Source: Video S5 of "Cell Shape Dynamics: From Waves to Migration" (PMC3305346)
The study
The authors film Dictyostelium discoideum amoebae, extract each cell's outline by computer, and measure how local boundary curvature and boundary motion change over time, in cells on surfaces and in cells without surface contact.

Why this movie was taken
It shows cells that are kept from adhering to the glass. Cell membranes and glass coverslips are both negatively charged, so in a very low-salt solution (phosphate buffer diluted to 10^-3) the cells are electrostatically repelled from the coverslip. The cells are aca− (adenylyl cyclase A null, AX3 background), which do not produce cAMP; they were starved and developed for about 5 h. Green is CellTracker Green, a dye filling the cytoplasm; it shows cell shape and is not a reporter of any particular protein. Single panel with many cells, confocal fluorescence, one frame about every 2 s, 15.4 min in total (461 frames). Scale bar (green, lower right in the first frame) 20 µm. No clock is printed. Cells can drift because they are not attached.

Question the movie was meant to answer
How does the outline of these cells behave over time when they are not attached to a surface?

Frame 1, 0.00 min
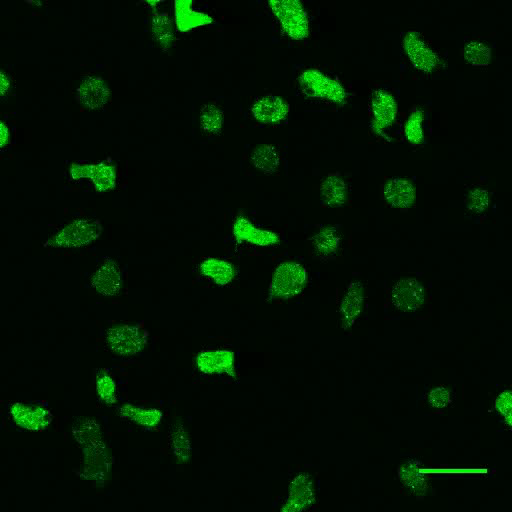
These are starved Dictyostelium amoebae, each about 10 µm across, whose outline is set by the actin cortex beneath the membrane. In other work, branched actin polymerisation pushes out pseudopods at the front, while myosin II contracts the sides and rear. About 5 h of starvation normally makes the cells more polarised and ready to follow cAMP. Because aca− cells make no cAMP, they cannot signal to one another with it, so shape changes here should mostly reflect each cell's own cytoskeleton. On glass, adhesion anchors protrusions and turns cortical force into crawling. Here charge repulsion is meant to remove that anchor, which tests whether the cortex still makes and moves bulges without a surface to grip.

The population starts out mixed. Many cells are nearly round, but others are elongated, bent or lobed, with concave flanks, and several taper to a narrow tip or carry a thin projection. So being round is not the only state open to these cells, although one frame cannot separate active protrusions from retracting tails. Dye-poor patches inside some cells are probably vacuoles or other organelles. Brightness differences between cells likely combine dye loading with height in the confocal slice, so a small, dim profile may be only the edge of a larger cell.

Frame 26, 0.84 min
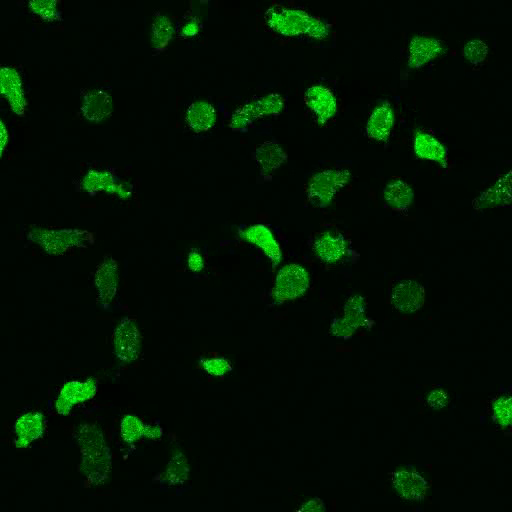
Without a firm grip on the glass, many cells still change shape greatly within seconds. One round cell in the upper middle stays about 9 µm across for over half a minute, then lengthens to about 17 µm in roughly 10 s. Its cross-section in the slice grows too, so part of the new arm probably came in from above or below. A neighbour to its right puts out lobes, becomes three-armed by about 0.4 min, then gathers into a compact body with one short tip. The bent central cell narrows behind a small knob that fades as its opposite end lengthens and curves. This suggests local actin-driven protrusion paired with contraction elsewhere, probably by myosin II, though actin itself is unlabelled. Neighbours deform differently at the same moment, so passive stretching by flow is unlikely to explain the shapes. Several round cells barely shift, but a cell held by the glass would do the same, so they do not exclude flow.

A cell just right of centre shows a round, dye-free compartment that disappears by 0.57 min. In this dilute medium it may be a contractile vacuole expelling water, although a macropinosome or a change of height could look similar. Profiles that shrink, such as one left of centre, may be cells leaving the slice.

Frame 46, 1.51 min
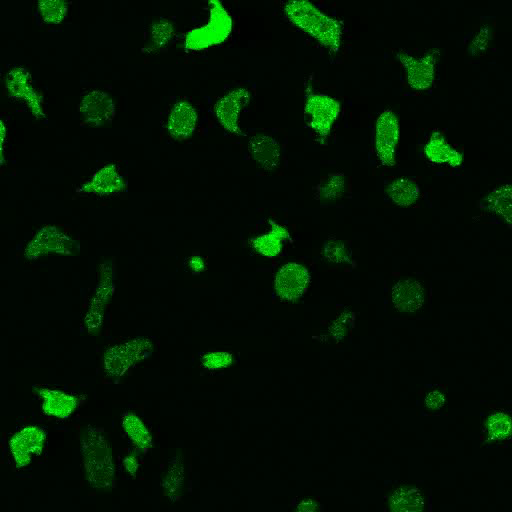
These cells keep breaking and rebuilding their polarity, and new protrusions often fork. The bent central cell pinches at its waist by 0.94 min, then gathers into a compact body trailing a thin tail. By 1.27 min a narrow projection has grown from the opposite side, and in about 15 s it widens and splits into two tips. The wedge-shaped cell at upper right lengthens, then spreads one end into two arms. Splitting pseudopods are common in crawling Dictyostelium; here competing actin patches at one front probably do the same with little traction, though membrane folds passing through the slice could look similar.

The rod-shaped cell in the upper middle shortens and bends into a crescent in about 25 s, so its cortex probably contracts along one flank. Other cells lose their points: the dim cell below it and the large one near the centre smooth into ovals. The dim round cell at right has so far wandered less than 0.2 µm, while a truly free cell of its size should diffuse by micrometres. It is therefore probably held by the glass and says little about unattached cells or about flow.

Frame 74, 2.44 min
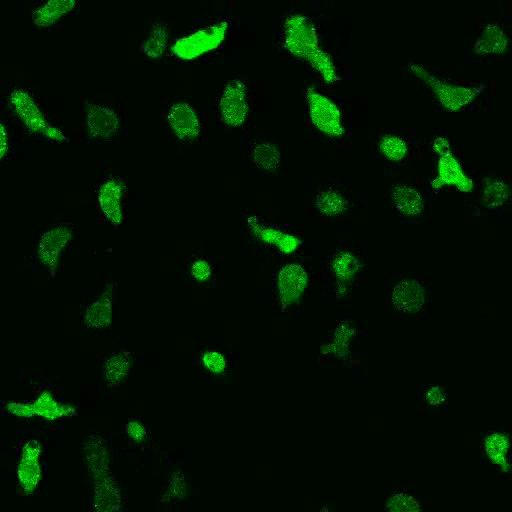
Without a foothold, one cell pours most of its cytoplasm through its own waist. The branched cell at right pushes out a lobe by 1.67 min and a thin neck forms behind it by 1.81 min. The lobe then swells as the old body shrinks to a knob, and the new front forks by 2.28 min. The neck barely moves while the cell passes through it, so the constriction travels backward along the cell. Probably actin expands the front while a myosin II-rich cortex squeezes the rear; rapid reversal and the lasting rear knob argue against division.

The two-armed cell at upper right loses its fork, becomes a crescent, then a rod about 20 µm long within 10 s, though unfolding into the slice may contribute. The round cell below centre now grows a point, so roundness was a pause for it, while its neighbour to the right stays round and in place. The cell between them acquires a dye-free compartment, perhaps a macropinosome or contractile vacuole.

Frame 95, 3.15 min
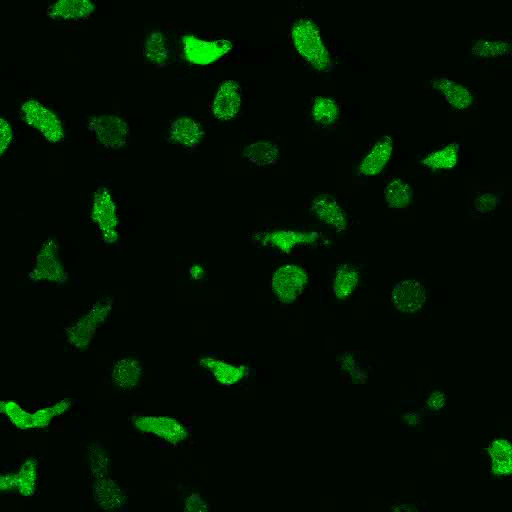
Several cells now simplify into single bodies, while at least one builds several fronts at once. The branched cell at right absorbs its rear knob by about 2.81 min and becomes a wedge. This completes its flow through the waist and strengthens the case against division. In the two necked cells, at upper left and top centre, the far lobe is not pulled in. The neck itself broadens until lobe and body merge, giving thick, smooth bodies within about 35 s. Cytoplasm probably passes into the lobe as the constriction relaxes.

The central cell gathers up, arches into a crescent by 2.81 min, then bears several short projections by 2.91 min. It next flattens into a ragged strip with side tips, so actin patches probably compete without one dominating. Faint detached pieces may be arms crossing the slice.

The large round cell below centre loses its point and is round again, so its polarity was brief. Its neighbour to the right remains round. The cell between them no longer shows its dye-free compartment, consistent with vacuole discharge or a height change. Two small profiles at lower left become long bodies, by elongating, tilting or entering the slice.

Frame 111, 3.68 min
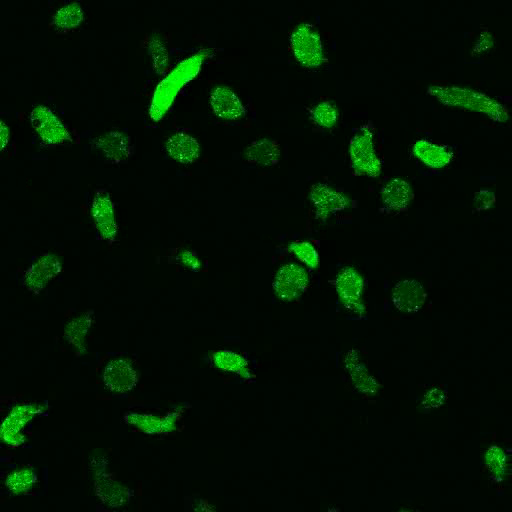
These cells can concentrate in one front after starting several. The central ragged strip loses its side tips by 3.25 min, then its cytoplasm gathers into the end nearest the round cell. The opposite end thins to a tail that is barely visible by 3.68 min, either drawn in or just outside the slice. One actin-rich end probably prevailed while myosin II contracted the remainder.

The brightest cell, at upper left, lengthens from about 14 to 26 µm in only 6 s around 3.3 min. The far tip of its new arm is well defined while the stretch behind it is still dim. The arm then brightens into lobes joined by narrow necks, which merge into a smooth rod by 3.68 min. An arm already formed above or below the focal slice and swinging into it explains this order best, though a pressure-driven outgrowth is possible. Here the constrictions open rather than travelling to the rear. The upper-right cell also becomes a long rod, and tilting could contribute in the same way.

A compact cell above centre grows a brief point and loses it, while the T-shaped cell at lower left rounds up. The cell just above the central one fades, then returns three-cornered, probably partly through a height change.

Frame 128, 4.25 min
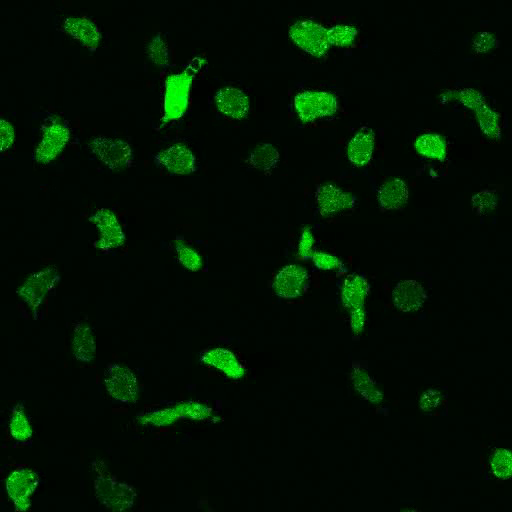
New ends often come into view here as small knobs that only then join their cells through a narrow neck. Beside the top-centre cell a small knob appears by 3.88 min, is joined to it by a neck at 3.95 min, and is a lobe by 4.25 min. The compact cell below it shows the same order, but its neck opens and the lobes merge into a rod by 4.05 min. The cell right of the central round one also gains a necked lobe. Because each knob is first seen detached, its stalk must lie outside the slice. The cells are probably extending arms in three dimensions that drop into focus, as well as moving cytoplasm into them. Actin growth, or a pressure-driven bleb, could start such an arm, and the dye cannot tell which.

The central cell's compact state is only a pause. Its thin side end is clearly back within seconds, carrying a dye-free compartment, and by 3.78 min the cell is three-armed, then two-lobed with a narrow waist.

The brightest cell shortens, leaving one end a thin process holding a row of dye-free compartments, perhaps contractile vacuoles or macropinosomes packed there as cytoplasm drained away.

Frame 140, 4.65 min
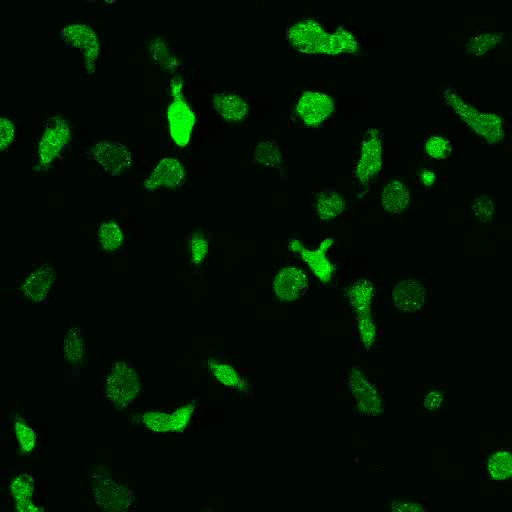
The brightest cell now holds a single axis. Its cytoplasm moves away from the end carrying the dye-free compartments: the body reaches out at the opposite end by 4.39 min, and from 4.52 min it trails a narrow stalk with one ring-like compartment, which shortens by 4.65 min. The compartments therefore mark the rear. Contractile vacuoles gather at the rear of migrating Dictyostelium (PMC9344532), though macropinosomes remain possible.

The central cell's waist does not last. Its smaller lobe thins and shortens, then the waist opens and the cell is one rod by 4.52 min. Within about 8 s it raises a second arm beside the old tip, so one end is forked again. Probably myosin II contraction empties the failed lobe before new actin patches compete.

The top-centre cell's neck also broadens, merging lobe and body. The crescent and wedge at left lose their points, while the round cell beside the central one stays unchanged.

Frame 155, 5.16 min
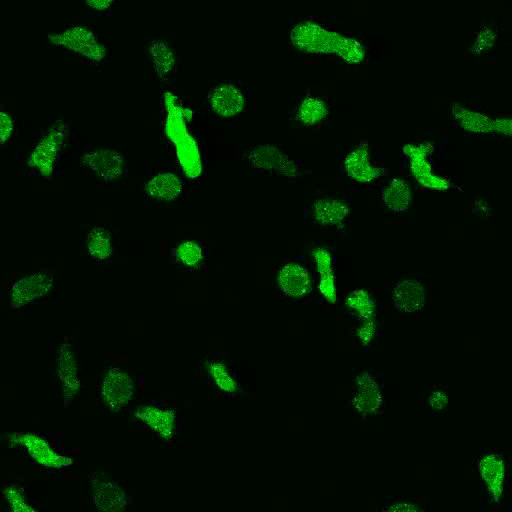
The brightest cell shows that a bulge on a moving cell ends up toward its rear. A lobe swells from its flank by 4.75 min, then thins to a stalk with a small knob by 4.99 min and has nearly been drawn in by 5.16 min. Meanwhile the front advances 6–8 µm and the cell's centre about 5 µm, while the bulge slips back by only 1–2 µm in the field. Relative to the cell's centre it therefore moves rearward at roughly 15 µm/min. Side bumps on suspended Dictyostelium also run to the rear, at about 13 µm/min (PMC3212573). Actin growth probably continues at the front while cortical contraction, perhaps by myosin II, empties the side lobe.

The central cell resolves its fork: one arm thins and fades within about 10 s, and the cell becomes a rod by 5.09 min. The upper-right cell gathers into an oval, then gains a necked lobe within about 10 s.

Two profiles at right join into one branched body by 4.82 min, probably one cell whose bridge lay outside the slice. The round cell beside the central one keeps its shape while a dye-free compartment at its edge comes and goes, perhaps a contractile vacuole emptying.

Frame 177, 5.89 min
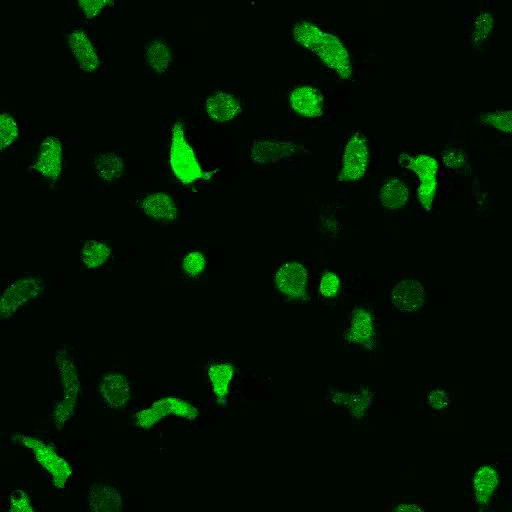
Three cells draw cytoplasm toward one end and leave a thin rear. The central rod narrows at one end and a knob forms there by 5.39 min. By 5.52 min that end holds most of the cytoplasm and the old body has thinned to a tail. The cell then sprouts several points, pulls them in, and is a small oval by 5.89 min, perhaps partly by leaving the slice.

The branched cell at right likewise gathers into a compact body by 5.39 min, trailing a hooked stalk tipped by a dye-free compartment. The brightest cell still carries such compartments at its rear, so a second cell supports their marking the back. Its flank bulge is gone by 5.29 min. Over this interval its rear advances about 9 µm but its front only 3–4 µm, so the cell shortens: rear contraction, probably by myosin II, outpaces actin-driven growth. Thin projections appear at the front by 5.89 min.

Most cells that have travelled share one direction: 14 of 15 that moved more than 8 µm since the start went the same way, elongated cells at about 3 µm/min and rounded ones at under 1. Polarised cells may be following a common cue, or a weak flow may carry those not held by the glass.

The wedge at lower left becomes three-armed, then a bent rod. The large round cell beside the central one now shows a slight corner.

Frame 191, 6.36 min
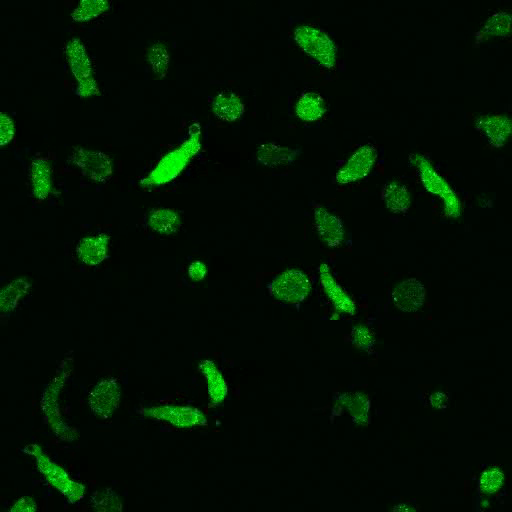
The brightest cell turns by choosing between competing corners of its front. At 5.96 min its broad leading edge has a corner on each side; the corner away from the earlier thin projections then grows, the other is absorbed by 6.29 min, and the cell becomes a spindle. The opposite end narrows to a stalk that still holds ring-like compartments, so the front reorients while the rear persists. Probably one actin-rich corner wins as myosin II squeezes the back.

The small central oval breaks symmetry again. By 6.19 min it extends a thin process opposite an end holding a dye-free compartment. A knob appears on the process by 6.29 min, and the gap is bright about 4 s later, making a rod. This third case strengthens the link between such compartments and the rear.

On the neighbouring large round cell the corner becomes a blunt point that slides along the margin, about 75° or 9 µm, between 5.89 and 6.13 min, while the cell stays in place. The point also changes width on the way, and the bright spots inside the cell seem to turn much less than it does. That favours a deformation travelling through the cortex over the whole cell rotating, although the spots are too faint to be sure.

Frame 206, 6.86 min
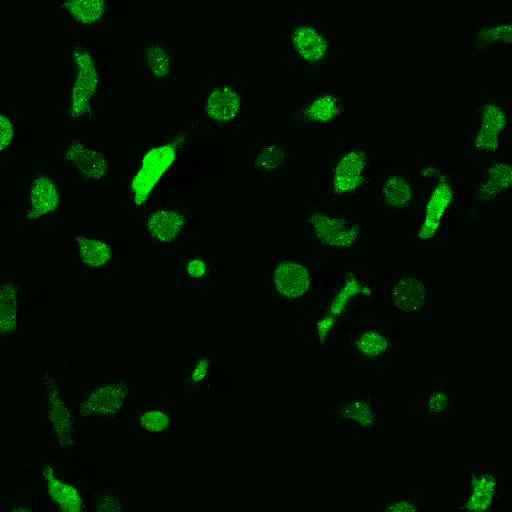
The cell at right turns without a foothold by building a new front at an angle to its old axis. Between 6.43 and 6.70 min its leading end swings to the other side, making the cell a hook. The bend hardly moves while the body passes it, leaving a thin, fading rear on the old axis. Actin growth probably sets the new direction while contraction empties the old body.

The central rod also redirects. The small knob beside its blunt end becomes one corner of a widened front by 6.53 min, then lengthens, while the competing corner shrinks to a side remnant left nearer the rear. The far end carries a ring-like compartment, as do the trailing stalks of the brightest and lower-left cells, so the rear association strengthens. By 6.86 min a necked lobe has formed at the new front.

The round cell beside it absorbs its blunt point, so that deformation was transient. The lower two-lobed cell becomes a smooth oval within about 10 s; its later shrinkage may partly reflect height.

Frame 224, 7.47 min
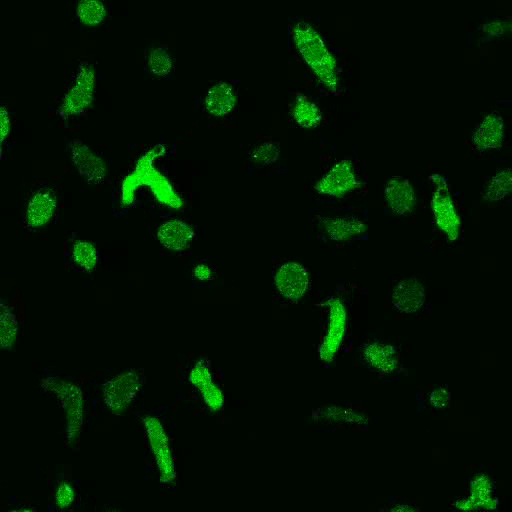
The brightest cell splits its front again. Its leading end, a single tip at 7.06 min, carries two divergent arms by 7.26 min; a third corner on its flank is then absorbed, and both arms still compete at 7.47 min. Throughout, the rear stalk keeps one ring-like compartment, so polarity is reset at the front while the back stays put. Probably rival actin patches pull the front apart while myosin II holds the rear narrow.

Two ovals, at top centre and lower left, become rods 22–25 µm long within 30 s. Their length rises in steps of 5–7 µm between frames 2 s apart, so arms entering the focal slice probably add to true growth. The top-centre cell, like the central rod and the hooked cell at right, has dye-free compartments at the end opposite its advancing tip, extending the rear association to more cells. The small cell at lower centre gains a necked knob by 7.37 min that swells within 6 s.

The large round cell and its dim neighbour stay round, so protrusion is not synchronised across the field. The dim one remains fixed and is probably attached. The lower-right cell's fading and return as a strip is probably partly a height change.

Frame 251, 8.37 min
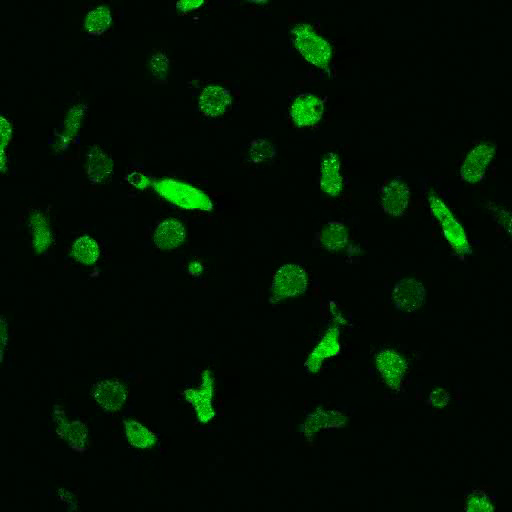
The brightest cell settles its fork by absorbing one front into the other. Its losing arm folds back against the winner by 7.77 min and merges by 7.90 min. Cytoplasm then drains through a waist into the winning end, leaving by 8.37 min a rear knob almost filled by a ring-like compartment. Probably actin growth persists at one front while myosin II squeezes the rest. The central cell similarly narrows to a rear stalk; its new side arm stays near that stalk as the body moves on.

Knobs can lead to a lasting new end or only a brief one. The triangular cell rounds up, then a faint knob appears beyond it, joins it by a thin neck and makes it a rod within about 20 s. The lower-left cell's knob, seen apart from it at first and attached by 7.90 min, swells into a lobe within about 6 s. The cell then shortens into that end, and by 8.1 min the lobe has merged into a compact body with one thin strand. The top-centre cell's advancing tip also shrinks to a thin point, so its dye-free compartments, at the other end, are not always at the narrow end.

The large round cell suddenly grows a point, so its roundness was another pause.

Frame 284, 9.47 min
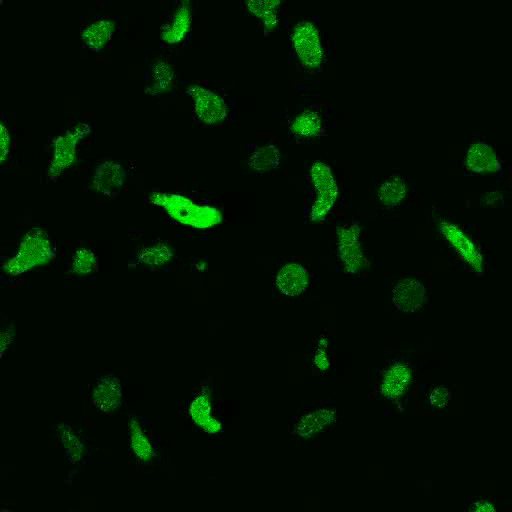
Small knobs keep turning into whole ends. The rounded cell above the brightest one carries a necked knob by 8.57 min; the neck widens over half a minute and the cell is pear-shaped by 9.11 min. Near the bottom, the formerly three-armed cell has rounded up, with a fading tail on one side. By about 9.2 min it sends a thin process from the other side, which swells into a lobe by 9.47 min. Probably cortical contraction supplies the pressure and local actin growth or a weakened cortex sets where it goes.

Other points fail: the large round cell absorbs its point by about 8.74 min, and the round cell at upper middle grows and loses one within about 25 s.

The brightest cell shortens its rear stalk while a hooked front smooths into a broad lobe. Its ring-like compartment is gone by 9.31 min although the stalk stays in view, so discharge or inward movement is likelier than the whole stalk leaving the slice. The spindle at right shows a compartment in its leading half at 8.91 min, which weakens the rear association. The central cell's shrinkage is probably partly a height change.

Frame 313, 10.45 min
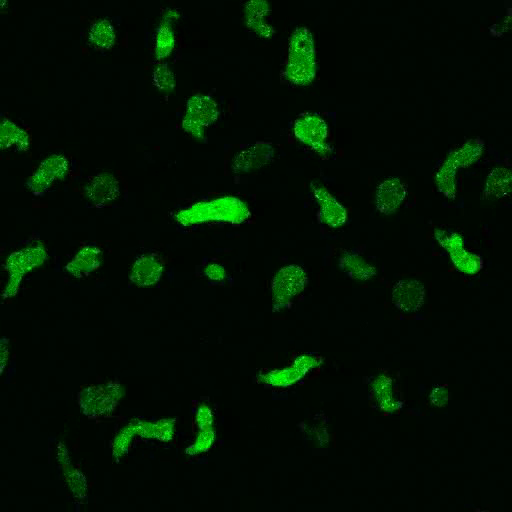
Fronts still fork and turn without a firm foothold. The brightest cell's leading end grows corners by 9.64 min and flares into two by 9.81 min, but is rounded again about 10 s later, so neither becomes a lasting arm. Probably rival actin patches fade as cortical tension evens out the front. The cell keeps its rear stalk, where a ring-like compartment reappears at 9.81 min. This suggests that the compartment refilled or re-entered the slice, and again links it to the rear, though another dye-free spot sits near the front at 9.98 min.

The spindle at lower left commits to a turn: its end forks by 9.64 min, and one arm lengthens until the cell is a long bent rod. At right, the other spindle swings out a long arm and becomes a V by 9.7 min, then draws the arm in and is compact by about 10.1 min. At upper right, a round cell becomes a bent, two-armed body in about 20 s.

The large round cell becomes oval by 9.98 min, then slowly grows another point, so symmetry breaking recurs although its position hardly changes. Its dim round neighbour stays round and in place. The lower-centre cell's shifting lobes and growth into an elongated body may partly reflect entry into the slice.

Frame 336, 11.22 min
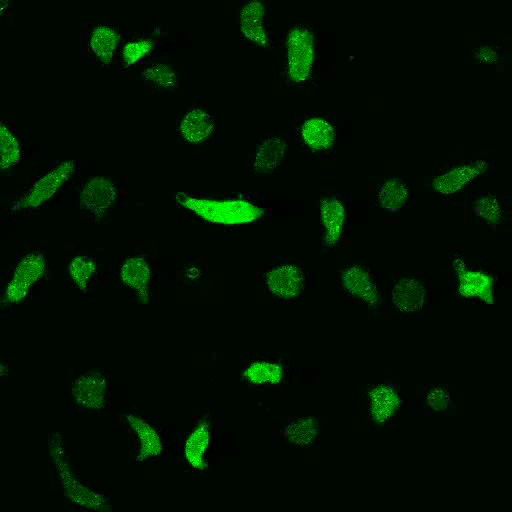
Rounding up and repolarising run side by side here, so losing a front does not push the whole population toward a sphere. The large round cell absorbs its point by 10.85 min and stays round, and two upper-middle cells lose their narrow ends too. Yet the round cell left of centre grows a tapered tip within about 8 s at the end. Probably cortical tension rounds cells until a new local actin burst or contraction breaks symmetry.

The upper-right bent cell grows a third arm by 10.58 min, then merges its arms into a spindle by 11.22 min. The bright cell at far right flares its front into several corners while a ring-like compartment stays on its rear stalk. The brightest cell also keeps rings at its rear, which hardly moves as the opposite end advances and narrows, so the rear association strengthens again.

The lower-centre cell draws in a small terminal knob, another that fails to become a front. The small central cell shrinks to a faint ring, probably by leaving the slice.

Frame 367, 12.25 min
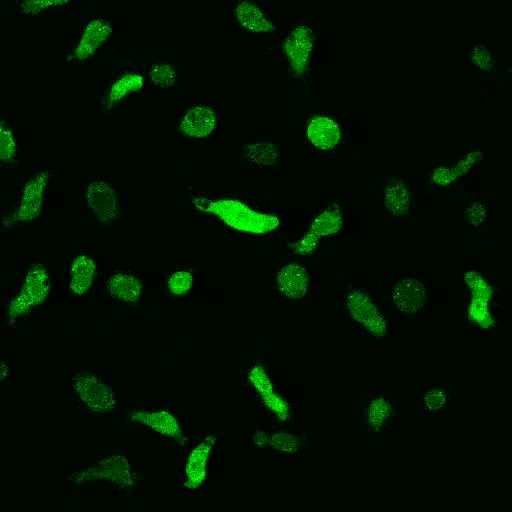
Fronts without a foothold still fork, and the losing arm is left behind as the cell moves on. The lower-centre cell contracts into a pear with a thin tail, then flares its opposite end into two corners by 11.92 min. One corner lengthens into the new front. The other sits on the flank by 12.09 min and is absorbed by 12.25 min, leaving a waisted rod. Probably one actin patch persists while myosin II empties the rest. The bright three-armed cell at far right likewise becomes a rod within about 10 s.

The bright cell near the bottom drains into one end, leaving a knob on a thin neck. The knob looks detached, then is continuous with a refilled rod. The cell beside the brightest one rounds up, then fills a necked lobe in about 10 s.

The brightest cell now advances at both ends by about 5 µm, with its compartments still at the rear. The small central cell returns as a rod, then rounds up; its sudden reappearance supports the earlier loss from the slice.

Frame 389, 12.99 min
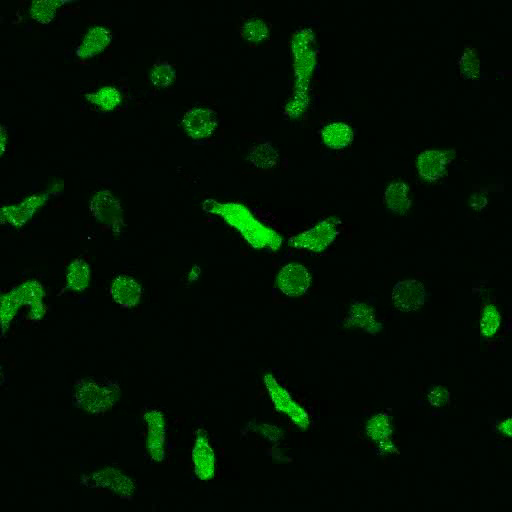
The lower-centre cell shows again that a losing front stays put while the cell slides past it. Its leading end breaks into corners by 12.39 min. One becomes a side arm that hardly moves as the front advances a few micrometres, so by 12.76 min the arm lies near the rear, and by 12.86 min both it and the thin tail, which briefly held a ring-like compartment, are absorbed. Probably actin growth continues at the winning corner while myosin II empties the rest.

The brightest cell flares its front, then extends one corner as a thin tip that cytoplasm fills within about 6 s; its rear stalk and ring persist.

The top-centre cell gains about 10 µm in 8 s, ending in a lobe. A faint process was already visible there, so filling or entry into the slice fits better than growth alone.

The far-right cell drains into one end, and the branched cell above it gathers into a compact body. The bright round cell raises brief points, while the large round cell below the brightest one stays round.

